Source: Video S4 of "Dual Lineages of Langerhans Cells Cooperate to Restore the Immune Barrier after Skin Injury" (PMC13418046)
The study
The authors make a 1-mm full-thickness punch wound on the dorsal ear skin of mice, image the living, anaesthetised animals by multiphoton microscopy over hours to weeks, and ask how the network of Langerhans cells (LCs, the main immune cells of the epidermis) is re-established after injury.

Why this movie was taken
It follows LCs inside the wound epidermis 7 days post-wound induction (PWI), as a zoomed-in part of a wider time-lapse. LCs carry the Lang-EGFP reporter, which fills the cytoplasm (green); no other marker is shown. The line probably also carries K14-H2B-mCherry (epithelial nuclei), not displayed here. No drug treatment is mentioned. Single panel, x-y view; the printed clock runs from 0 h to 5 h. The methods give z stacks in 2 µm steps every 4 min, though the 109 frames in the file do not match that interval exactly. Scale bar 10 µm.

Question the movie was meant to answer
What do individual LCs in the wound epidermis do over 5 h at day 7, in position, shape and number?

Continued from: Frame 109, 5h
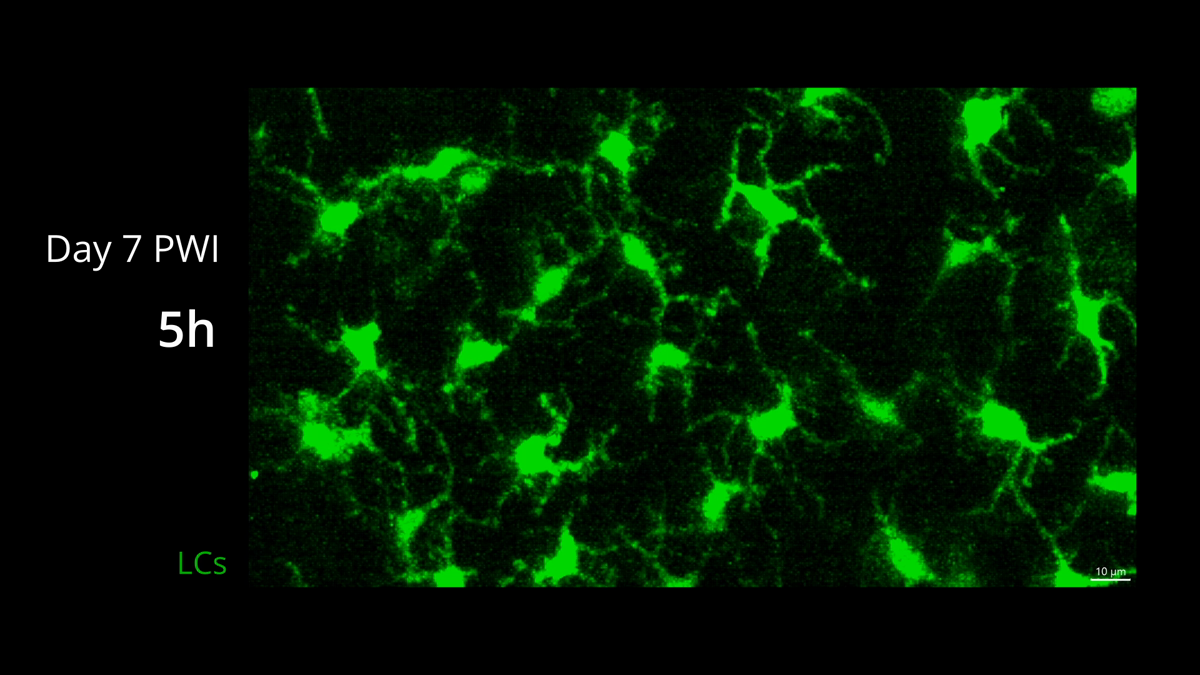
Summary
Langerhans cells in the day-7 wound epidermis form an established but adjustable network, in the wider movie already about as dense inside the wound as outside. EGFP-filled cells sit among unlabelled keratinocytes, extending dendrites that probably sample antigen and guide body movement. At 0 h, about twenty-five cells with mixed shapes were mostly spaced apart. Through 0–1 h they remodelled dendrites, and some slid their bodies along extended processes. From late in clock 1 h to 2 h, the central cell withdrew its dendrites and rounded to about 12 µm, as expected for mitosis. Late in clock 2 h it elongated and gained a shallow waist, and in clock 3 h it re-extended processes. By 4 h two daughters lay about 19 µm apart, and by 5 h about 26 µm, both with dendrites. Meanwhile a touching pair parted near 3 h and ended wider apart. Most cells moved only a few micrometres, part of it a shared drift, but three travelled about 19–27 µm, and another slid about 16 µm and then came back about 12. I saw one division and no clear death.

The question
Individual Langerhans cells followed different courses. Most held territory while reshaping dendrites, a few relocated, and one divided, for a net gain of one. The movie answers clearly that a cell can divide inside the wound: compare the branched mother at 0–1 h, the rounded cell at 2 h and separated daughters at 4–5 h. It answers position and shape well too, although cells may also move in depth. Total number is answered only partly: visible bodies rise from about 25 to 29, but apart from the division the rise comes from bodies crossing the field edge or sharpening into focus. How the network is re-established overall remains open: one field cannot weigh proliferation against migration or recruitment, and origins are unmarked. The wider movie marks six dividing cells, all inside the wound, including this one, so the event is not isolated. A 2018 review left open whether infiltration or in situ proliferation refills wounds (PMC5799717).

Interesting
First, the touching pair separates from about 14 to 25 µm, close to the final spacing of the known daughters. They may be sisters born before the movie, with mutual spacing after division. Confidence is low; earlier imaging or multicolour clonal labelling would test it.

Second, cells differ in mobility: a cell on the side facing the wound interior travels about 27 µm, whereas the branched cell beside the mother, toward the wound margin, keeps its body and looped dendrites almost in place. Near that margin, a dim body without dendrites shuttles along the field edge. These could reflect newcomers versus settled residents, local crowding, or for the dim body another cell type or plane. I am confident of the difference, not its cause. Tracking alongside epithelial nuclei would separate crawling from tissue flow, and photoconversion at the wound edge could mark newcomers.

Third, new dendrites appear within about 45 minutes of the waist forming, before the daughter bodies visibly separate, and the upper daughter later trails a process toward her sister. Other work links Langerhans cell dendrites to surveillance and cell spacing (PMC12516128), so they may help set the daughters' spacing through contact. Confidence is moderate to high for rapid regrowth but low for contact or function. Membrane labelling with finer z sampling, then laser-cutting the process, would test this.

